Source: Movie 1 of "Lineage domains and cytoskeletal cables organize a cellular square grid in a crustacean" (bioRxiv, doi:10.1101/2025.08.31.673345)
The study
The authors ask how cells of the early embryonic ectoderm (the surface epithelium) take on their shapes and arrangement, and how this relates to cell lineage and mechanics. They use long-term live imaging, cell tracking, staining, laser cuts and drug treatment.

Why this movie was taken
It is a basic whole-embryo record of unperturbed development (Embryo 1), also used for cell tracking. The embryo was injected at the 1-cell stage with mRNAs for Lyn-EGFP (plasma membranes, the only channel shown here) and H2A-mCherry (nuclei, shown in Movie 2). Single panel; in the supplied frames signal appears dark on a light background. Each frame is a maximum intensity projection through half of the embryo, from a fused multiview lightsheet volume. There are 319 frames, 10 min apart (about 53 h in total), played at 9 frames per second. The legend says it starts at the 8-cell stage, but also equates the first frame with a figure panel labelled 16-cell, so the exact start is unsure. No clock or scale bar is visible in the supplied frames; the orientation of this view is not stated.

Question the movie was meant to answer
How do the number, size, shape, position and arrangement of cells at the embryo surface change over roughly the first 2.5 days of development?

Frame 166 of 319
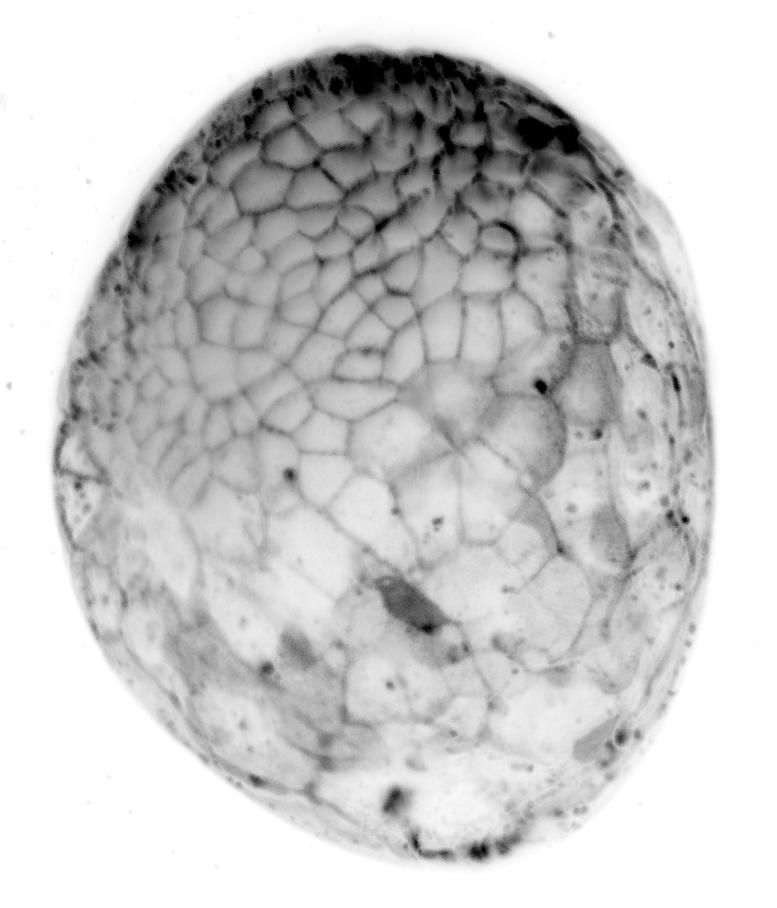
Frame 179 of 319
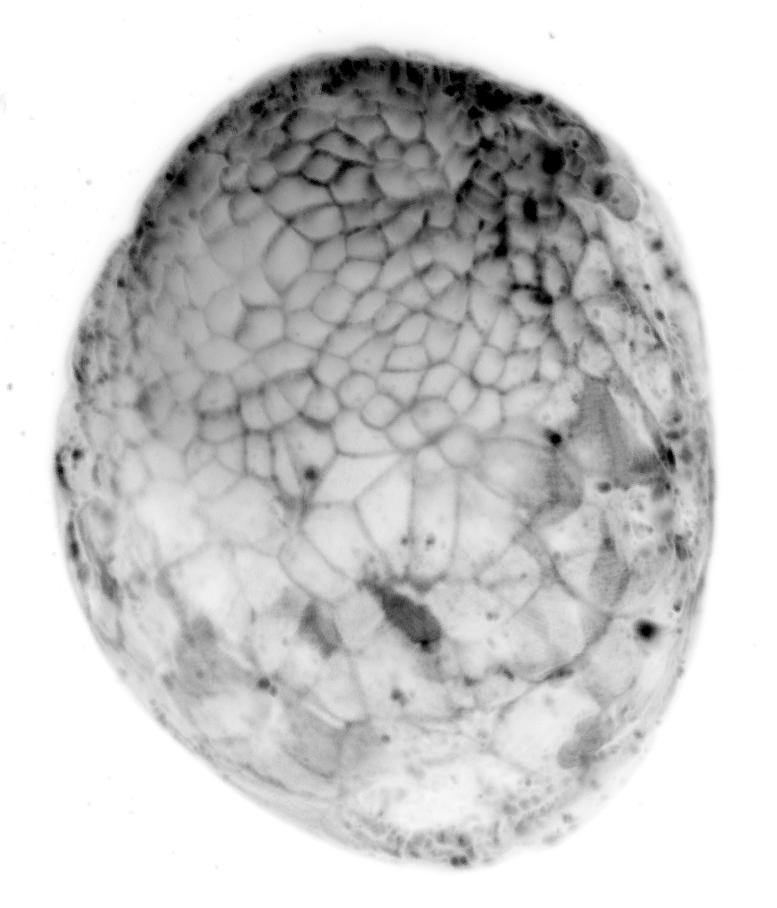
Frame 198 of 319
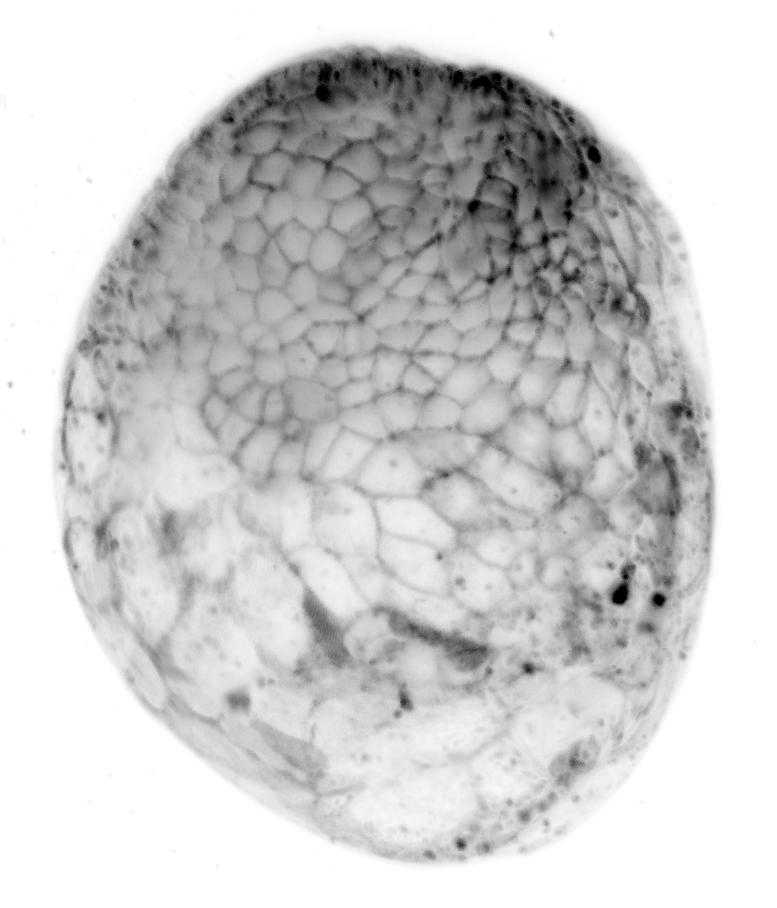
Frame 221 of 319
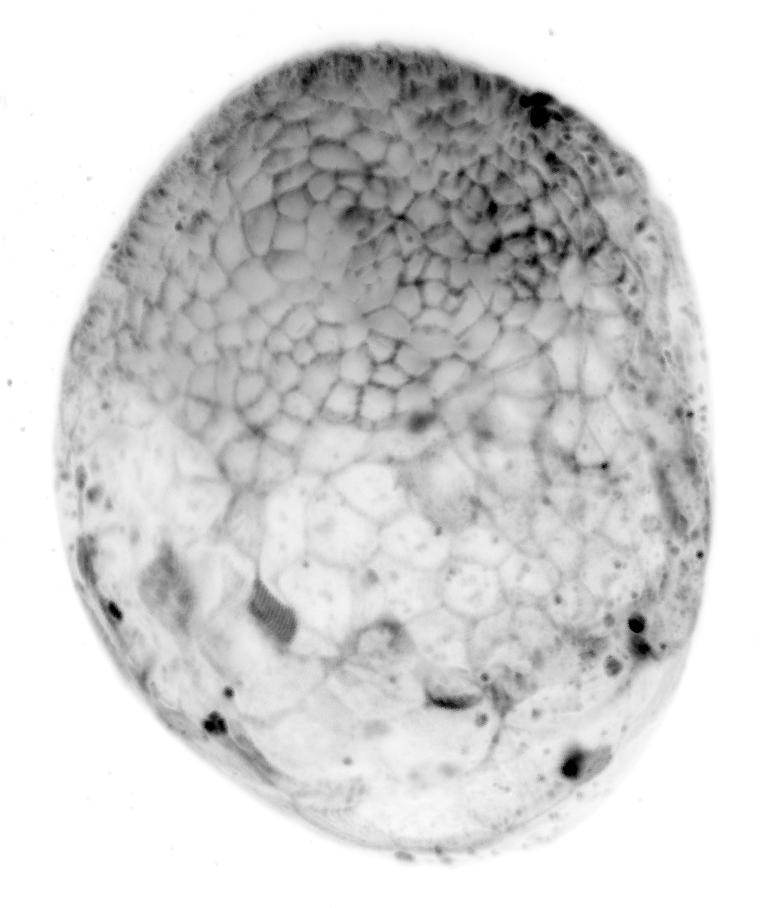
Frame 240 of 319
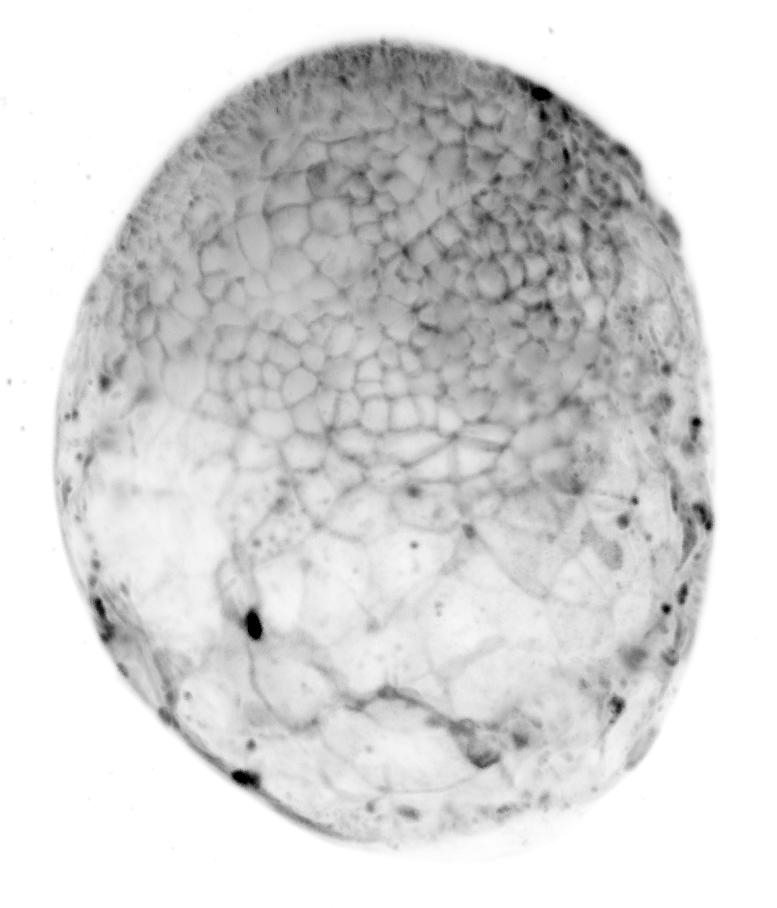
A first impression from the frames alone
A blurred, membrane-dense spot ringed by small thick-bordered cells: a possible internalisation site that later becomes the tangled territory. Frames show small cells with intense Lyn-EGFP borders clustering here from about frame 179. By 198-209 a fuzzy dark patch without readable outlines lies among them, with very small polygons just below it. By 219-221 the patch breaks up into thick-bordered cells. A dense domain stays at about this place through 246-264 and runs on into the tangled territory that moves lower by 319. Established knowledge: local apical constriction and ingression give small, strongly outlined faces around a depression, and Parhyale gastrulation brings cells below the ectoderm. Inference: this could be one place where deeper material enters or collects before spreading under the ectodermal grid. The notes treated the early cluster and the late tangle separately. Oblique viewing near the curved edge, crowding after division, or deep cells arriving from elsewhere remain possible, and no cell is followed inward.

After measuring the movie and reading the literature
Dark spot in germ disc: no sign of sinking
In one crustacean embryo, a dark, crowded spot at the edge of the germ disc is two neighbouring things, a passing blur and a patch of cells that became small and numerous, and neither loses surface area as the known inward-moving cells do earlier in the same movie.

Three tests the question needs cannot be run on these files: a cross-section, nuclear tracks at the spot, and a second embryo. What follows is surface evidence from one site in one embryo.

The first reader saw a dark, membrane-rich spot near the upper right shoulder of the germ disc and asked whether cells sink there before spreading below as the late tangle. The spot is real, but separate events were joined. Tiny polygons appear from about frame 197. A blurred smudge sits about 80 pixels above them and resolves near 213-215. Thick borders at 219-221 lie mainly at the polygon site. By 233-243 that site is a readable sheet, and a new dark focus appears elsewhere at 247-259.

Sinking of a patch should shrink it. I used as positive control the gastrulation site that the paper outlines at upper left, with matched ring size and duration. There 25 of 25 overlapping rings fell to a quarter or less in each of three windows. At the spot, 0 of 25 polygon rings and 0 of 25 smudge rings did so in any of eight windows from 186 to 244. This excludes a collapse like gastrulation, not the loss of a few single cells.

Small outlines increased at the polygon site, from 4.3 to 6.7 on average, in 25 of 25 positions. Division would do this, but no division was followed. One result goes against me: the count then fell to 5.5, in 21 of 25 positions, more than in nearly all of the disc. The patch expanded by about a quarter at the same time, which would thin the count, but cell loss is not excluded. A mild contraction at 199-213 (median 0.88) and the dark arc at 213-223 also remain.

Timing argues against gastrulation. Frame 179 is about 38-39 hours if frame 1 is 9 hours. The paper places internalisation at 16-22 hours, and this embryo's surface is continuous ectoderm at 26 hours. Its flattened discs show small outlined surface cells in the anterior part, and divisions occur throughout. That these patches match the spot is inferred. The nearest opened paper describes an earlier gastrulation rosette.

The link to the tangle is weak: one of two points traced back from frame 289 passes near the spot, and flow cannot tell layers apart. Midgut precursors marked in later embryos are only a lead.

My reading is local crowding of surface ectoderm, probably by division, seen obliquely, at about 70%. A late internalisation site stands at about 8%. Reslicing the fused volume would decide.

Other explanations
1. A late internalisation site (reader's view), about 0.08. For: tiny dark-bordered cells, mild contraction (median x0.88, 199-213; smudge rings median x0.77, 186-200), and the count fall. Against: 0 of 25 rings collapse in any window, against 25 of 25 at the known site; frame 179 is about 38-39 hpf if frame 1 is 9 hpf, whereas the paper has gastrulation at about 16-22 hpf, at upper left in this view, and complete by 26 hpf. 
2. Already internal cells showing through, about 0.12 for the smudge and the leading guess for the late tangle (276-319). For: no readable outlines. Against: no depth information. 
3. Loss of a few single surface cells, about 0.08. For: the count fall. Against: the simultaneous expansion can account for it; no cell seen leaving. 
4. Pure optical artefact with no cell change, low: small cells are sharply seen. 
Link to the late tangle, weak: of 2 tangle points traced back from 289, 1 passes near the spot, at (539,250) in 199, and 1 does not, at (471,214). Flow cannot separate layers.

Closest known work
Nearest opened paper: PMC3878990 (passages read): Parhyale gastrulation starts with a rosette including g and Mav descendants, and the disc then condenses at the anterior pole. Same: a compact group of cells moving inward, the reader's proposal. Differs: it is earlier, before the disc condenses, and our spot shows no collapse. 
PMC5929908 (passages read; figure not viewed): Parhyale light-sheet imaging from day 3 marks the anterior head region and bilateral midgut precursors. Same: candidate identities. Differs: later stage; does not follow this spot. 
Alwes et al. 2011 and Chaw and Patel 2012 were not opened. 
Left as new: only the undescribed local timing of crowding and thinning at one site in one embryo.

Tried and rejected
Movie 2 nuclei under the spot: it appears to view another side. Silhouette matching for orientation: inconclusive. Registering Movie 3's hand-moved maps: not reliable. My first single-ring control used a larger ring and a longer window than the test, so I repeated it with matched size and duration. Forward-backward flow error of 0.6 px or less shows internal consistency only, not that one layer was followed. Mean brightness was not used: it drifts everywhere.

